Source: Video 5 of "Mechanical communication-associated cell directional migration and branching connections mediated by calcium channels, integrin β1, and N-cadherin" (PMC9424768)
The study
The authors seed primary rat airway smooth muscle (ASM) cells on a Matrigel hydrogel containing 0.5 mg/ml type I collagen, film them by time-lapse microscopy, and test which molecules matter for how separated cells interact mechanically.

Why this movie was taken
It tests N-cadherin, a cell-cell junction protein. Three panels side by side: left, untreated cells (ASM-Normal); middle, control siRNA (ASM-NC siRNA); right, N-cadherin siRNA (ASM-N-cad siRNA). Cells were seeded on the gel 72 h after transfection. The images are greyscale transmitted light with no fluorescent marker. Coloured lines are paths of individual cells tracked by hand in ImageJ; the colours only tell the tracks apart. Frames are 0.5 h apart; the clock, in the left panel, runs from 0.0 to 12.5 h. Imaging was generally with a 20x objective; no scale bar is visible.

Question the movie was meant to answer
Does reducing N-cadherin change how the cells move, or how they are arranged relative to one another, over this period?

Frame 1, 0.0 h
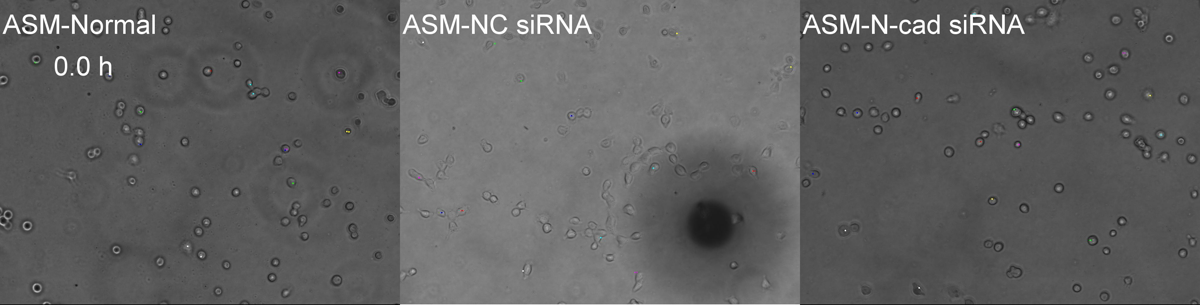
Airway smooth muscle cells are contractile cells that grip matrix through integrins and pull on it with actomyosin. On a soft, fibrous Matrigel-collagen gel, that pull can strain and align the matrix, so in other work separated cells sense one another through it and move or extend toward neighbours. Once they touch, N-cadherin can join their membranes and, through catenins, couple their actin cytoskeletons. The knockdown asks whether the cells need N-cadherin to move, to find neighbours or to hold the connections they make. N-cadherin itself is unlabelled here, so its loss has to be taken from the siRNA treatment.

The untreated and N-cadherin siRNA cells are mostly round and scattered, with some pairs and small clusters, as expected of cells that have barely begun to spread. Those contacts may simply reflect how cells landed. The control siRNA cells are already further along: many are teardrop-shaped or elongated, and some touch end to end, including a curved chain bordering the large dark body, perhaps a bubble or gel defect that has locally shaped their arrangement. The three populations therefore do not start equal, and later differences must be judged against this. Tracks are only points, so no migration can be read yet.

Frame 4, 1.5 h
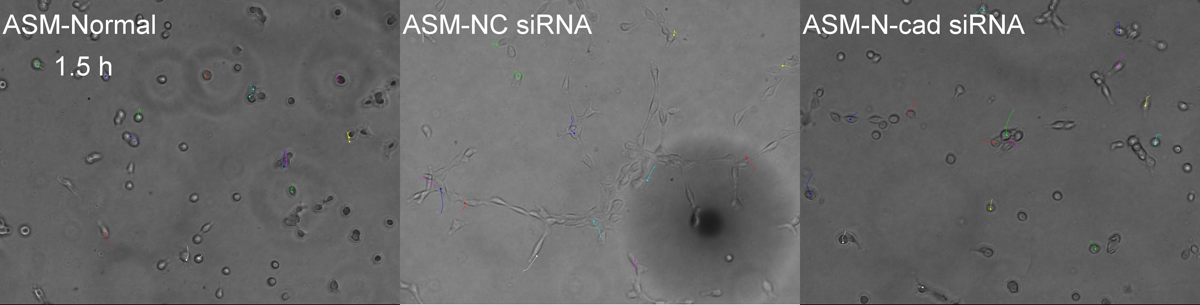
The control siRNA cells are turning loose contacts into a network, within about an hour. Neighbouring cells elongate along a shared axis and join end to end, so that by 1.0 h a continuous cord runs from the far group to the cluster beside the dark body. By 1.5 h the cord's cells are thinner and the curved chain has partly drawn into straighter strands, suggesting actomyosin tension carried through cell contacts, aligned collagen or both. The dark body shrinks, favouring a bubble, which could itself affect local geometry.

Untreated cells remain mostly round; one sends out a protrusion and then moves its body after it, showing integrin-based traction beginning. The N-cadherin siRNA cells also polarise, and one separated pair elongates and meets end to end, so knockdown has not abolished spreading or contact. Because untreated cells lag too, the missing long cords here cannot yet be attributed to N-cadherin loss.

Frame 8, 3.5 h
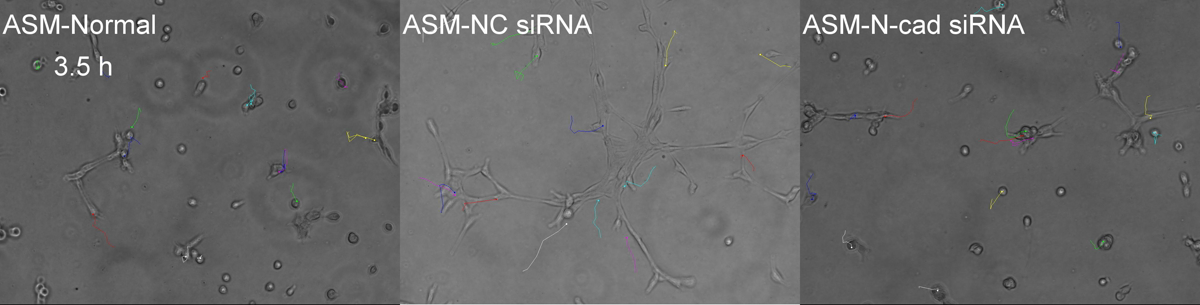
The control siRNA cells are turning their cords into a tensioned, branched network. Strands radiating from a central hub straighten, and the far group opens into a small mesh. A second curved chain, along the dark body's lower edge, ties into the hub by 2.5 h and is pulled into a straight strand with a forked end. The dark body fades away while the strands persist, so it was not holding them up. Cells at the former bubble's edge probably sense one another before contact: one sends a long process across the gap toward a three-armed neighbour, perhaps along strained collagen, though a soluble cue could also guide it.

Untreated cells now start the same programme. From about 2.5 h they elongate, and a tracked cell travels toward its neighbours as a bent chain forms by 3.5 h. N-cadherin siRNA cells keep pace with them: a lone cell joins a cluster, and elongated cells extend and link nearby groups. Initial approach and contact therefore survive knockdown, although residual N-cadherin or other adhesions may contribute. Whether these links last remains untested.

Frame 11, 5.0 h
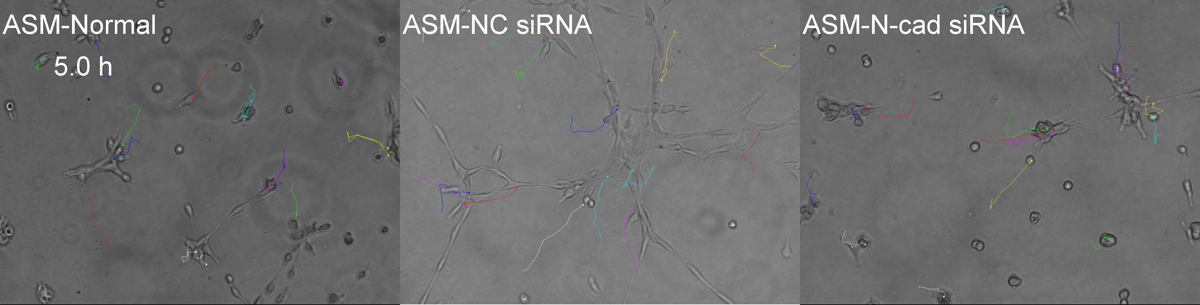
The untreated cells are now reaching across gaps and joining up. A small cluster and a lone spindle cell align on one axis, each extends toward the other, and the gap closes between 4.5 and 5.0 h. The resulting strand points at a spiky, star-shaped cluster, whose arm faces it, but stops about a cell-width short. Alignment before contact fits traction pulling collagen into a shared track, though a diffusible cue remains possible. Nearby, a round cell migrates into another cluster as other cells line up into a chain below it.

The control siRNA network keeps growing outward, sending long, straight strands from its mesh and beyond the former fork. At the former bubble's edge, a spindle cell and the three-armed cell extend toward each other and join by 4.5 h, adding a second tie beside an existing strand.

N-cadherin siRNA cells still migrate, one travelling toward a cluster while staying round, but their links shorten: one chain retracts, and the bent group is drawn into the cluster it had linked to, making one spiky clump. A side link separates by 4.5 h, though a thin process spans that side again at 5.0 h. Perhaps contraction is outpacing weakened junctions, but the untreated bent chain compacts too, so this is not yet specific to knockdown.

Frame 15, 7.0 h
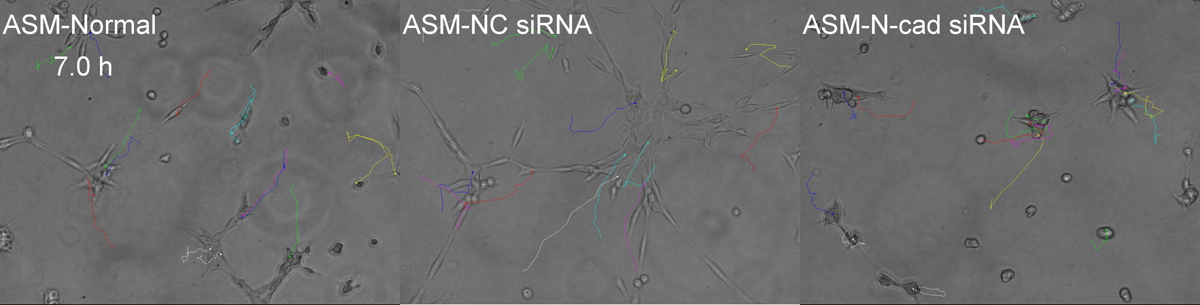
The untreated and control siRNA cells are now pulling their clusters together while keeping strands between them, and the N-cadherin siRNA cells build a strand of their own. In the untreated panel, the earlier strand reaches the star-shaped cluster and chains from two clusters meet in a V-shaped bridge, both by 5.5 h. The strand persists as its cells move along it toward that cluster, and another cluster turns spiky and gains a long link by 7.0 h. The control mesh contracts into a star-shaped node still tied to the hub.

Among N-cadherin siRNA cells, one cell sends out two opposite processes that bridge the groups on either side by 6.0 h, and a further cell joins the row at 6.5 h. By 7.0 h the cells have drawn into two short groups, with the strand between them stretched to a faint thread that still spans the gap. Elsewhere single cells join clumps, which compact. So reaching, contact and traction survive knockdown, and at least this link bears tension, perhaps through residual N-cadherin, other adhesions or matrix grip. Brief separations are not specific to knockdown: an untreated pair also parts, then re-touches.

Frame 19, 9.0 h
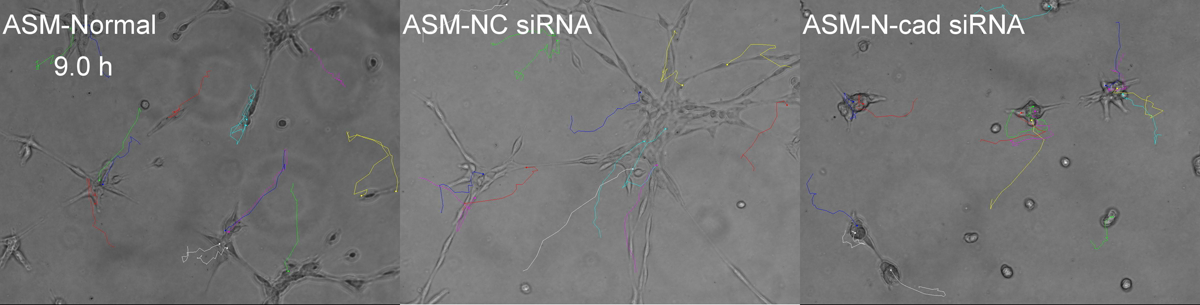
The untreated and control siRNA cells are consolidating their network by pulling bodies inward while keeping long ties out. The lower untreated cluster links to cells beyond it by 7.5 h, takes in an approaching round cell, and the link thickens into a cord by 8.5 h; the V-shaped bridge holds, and an upper cluster becomes a second hub with radiating arms. A spindle cell rounds up into a touching pair at 7.5 h and both halves elongate by 8.0 h, as in cell division. The control hub gathers into a dense star with radiating arms. Its link to the neighbouring node thins to a fine thread but stays continuous, as expected of a process stretched between two contracting groups.

N-cadherin siRNA clusters still probe outward but mostly contract into isolated, spiky clumps. Two upper clusters send facing processes that meet or nearly meet at 7.5 h, pull apart by 8.0 h, then face each other again across a narrow gap at 8.5-9.0 h. The lower strand holds throughout, thickens again and draws its two groups closer. Knockdown cells can therefore hold a connection under tension, and the shortfall may lie in recruiting cells to reinforce and extend strands, although lower local density could contribute.

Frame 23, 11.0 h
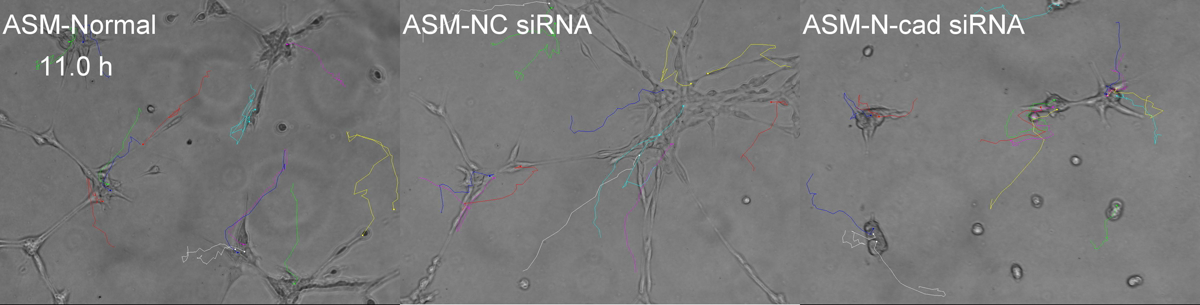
The untreated cells now join separate clusters into a wider network. Of two groups left of the star-shaped cluster, the upper keeps the tie it already had, while the lower extends a thin process that becomes a firm strand by 10.5-11.0 h and also links to a group below it. Another cell aligns with the lower cord and connects to it. Control siRNA cells keep moving into the hub while two neighbouring strands below it zip into a fork, as expected if tension and cell adhesion draw them together. Cells within two long control strands round up at 10.0 h and are paired at 10.5 h; by 11.0 h the daughters on one strand have elongated along it. Thin processes persist on either side, so strands outlast division of their members. The hub-to-node thread also persists, though its node end is nearly interrupted at 11.0 h.

N-cadherin siRNA cells also carry tension, but their links shorten. One linked pair of groups draws steadily into a single clump by 11.0 h. The two upper clusters re-link by 9.5 h, take in a round cell, and their bridge thickens even as it pulls them closer. Knockdown cells can therefore reinforce a connection. What differs is extent: their groups remain few and mostly isolated. Weaker coupling may contribute, but with fewer arms they also have less opposing pull to prevent collapse.

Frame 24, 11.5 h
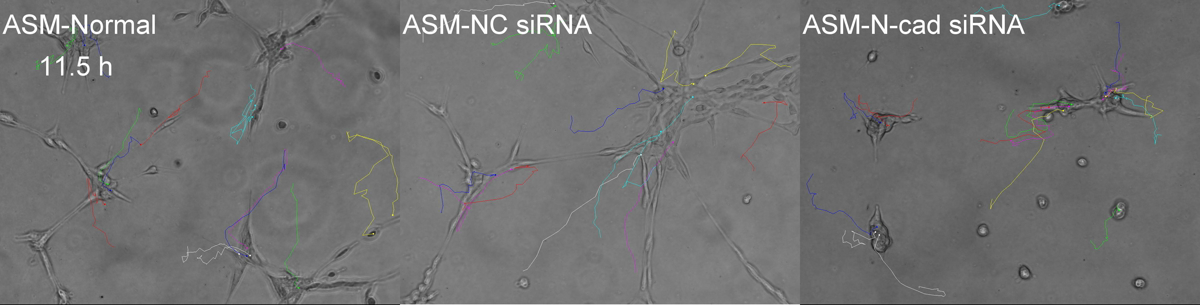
The knockdown cells are still probing for neighbours late in the assay. Of the two isolated clumps, one above the other, the upper has carried a downward process since 10.0 h, and the lower now points one back at it across a gap that neither has bridged. Paired extension along one axis would fit traction-strained collagen guiding both, which needs no N-cadherin, though a diffusible cue or chance is possible and a small focus change may exaggerate the tips. The upper knockdown bridge holds and keeps shortening. Below it the lone cells stay round, and a touching pair remains compact and unspread. These cells shift together, so that displacement is field drift, not migration. Their failure to elongate limits local network growth as much as any weak junction would.

Untreated and control siRNA networks keep their layout: the long strands, the control fork and the thin hub-to-node link persist, suggesting tension is roughly balanced between opposing arms. Cells still move within it: one tracked control cell slides from the node onto the strand toward the hub, and the nearly interrupted node end is closed again.

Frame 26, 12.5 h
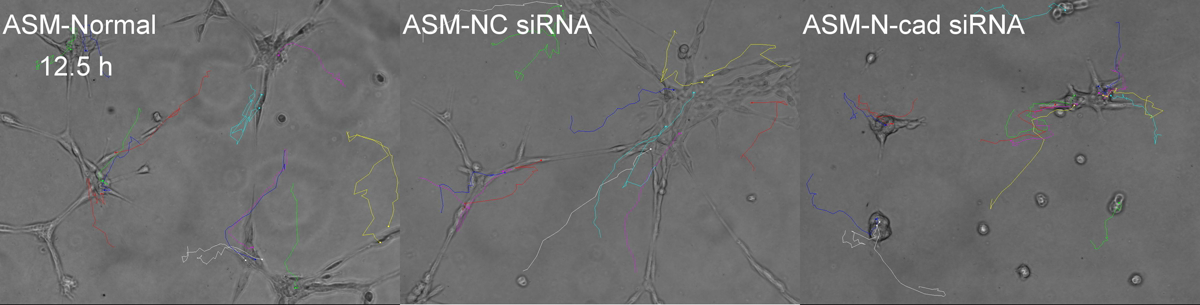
The knockdown clumps fail to turn late probing into a connection. The upper one lengthens its downward process by 12.0 h and still holds it out at 12.5 h, though thinner and faint in places, while the lower one keeps its point to 12.0 h, then retracts it and rounds up. Only one side therefore gives up. Without a partner or firm matrix grip, contraction probably pulled that process back; the survivor keeps matrix guidance possible but does not show it. The upper knockdown bridge survives by shortening, so its two clusters nearly merge, and a round cell creeps along with them.

The control network stays mobile within its fixed layout: two tracked cells move from the node along its strand toward the hub while the strand holds, so cells use these ties as migration tracks or are drawn along them. In the untreated panel, a spindle cell and the star-shaped cluster draw into a clearer strand, and another cluster extends a thin process toward its lower neighbour.

Knockdown therefore leaves movement and some durable contacts, but accompanies a sparser, clumped arrangement. N-cadherin probably helps extend and stabilise networks, though unequal density and spreading prevent firm attribution.

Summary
Airway smooth muscle cells grip the gel and pull on it with actomyosin. Probably guided by aligned collagen or other cues, they extend toward neighbours, join and carry tension through strands. Control siRNA cells began partly elongated at 0.0 h, formed cords by 1.0-1.5 h and a branched network by 3.5 h. By 11.0 h they had drawn into a dense hub that kept long arms, and cells divided within two strands that persisted. Untreated cells began round, elongated from about 2.5 h, bridged gaps at 4.5-7.0 h, and linked separate clusters by 11.0 h. N-cadherin siRNA cells also began round. They formed chains and branched clusters as early as untreated cells (3.5 h), then mostly contracted into compact, spiky clumps by 7.0 h. One strand, built by 6.0-6.5 h, thinned at 7.0 h but held, and drew its groups into one clump by 11.0 h. Two upper clusters met or nearly met at 7.5 h, parted, linked firmly by 9.5 h and were pulled close together by 12.5 h. Facing processes of two other clumps never met; only the lower withdrew.

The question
Partly. Arrangement differs: at 11.0 and 12.5 h both control populations have long strands joining clusters, while knockdown cells form mostly isolated clumps, one durable but shortening bridge and scattered round cells. The 3.5 h frame shows that knockdown cells elongate and join early, so the difference lies mainly in extending the network and keeping it extended. Movement is not abolished: the hand-drawn knockdown paths are about as long as those in the control panels (median path roughly a third to two-fifths of a panel's width in each), and several lead into clusters. Those cells were chosen by hand, and field drift adds a little to the knockdown paths, so speed and directionality are not ranked. The head start of the control siRNA cells, single fields, unmeasured knockdown and possible differences in spreading or viability prevent firm attribution to N-cadherin. In a companion movie of the study, control siRNA cells again branched ahead of untreated ones. Untreated cells, also round at 0.0 h, are the fairer comparison.

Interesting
First, knockdown clusters assemble early and collapse later: even links that last shorten until groups merge. Initial joining may need little N-cadherin, while keeping extended shapes under tension needs more, or too few opposing arms resist contraction. Moderately sure of the sequence, unsure of the cause. In other work on these cells, knockdown of α-catenin gave unstable branches with more clusters and free cells (PMC11118126), though α-catenin also affected matrix adhesions. Cutting strands with a laser and measuring recoil, with traction microscopy and siRNA-resistant N-cadherin rescue, would test it.

Second, many isolated knockdown cells are still round at 12.5 h. Spreading on this soft gel may depend on pull from neighbours, or these cells may adhere poorly or be unhealthy; in a companion movie many integrin-knockdown cells also stay round. The roundness is clear; the cause is a guess. Viability staining, integrin and focal adhesion imaging, and sparse control cultures would separate these.

Third, several control siRNA tracks converge on the hub, and some cells travel along a strand that stays in place. Strands may act as migration tracks, although gel contraction could also carry cells inward. Fairly sure of the convergence, less of active crawling. Embedded beads and collagen imaging would separate gel displacement from crawling.

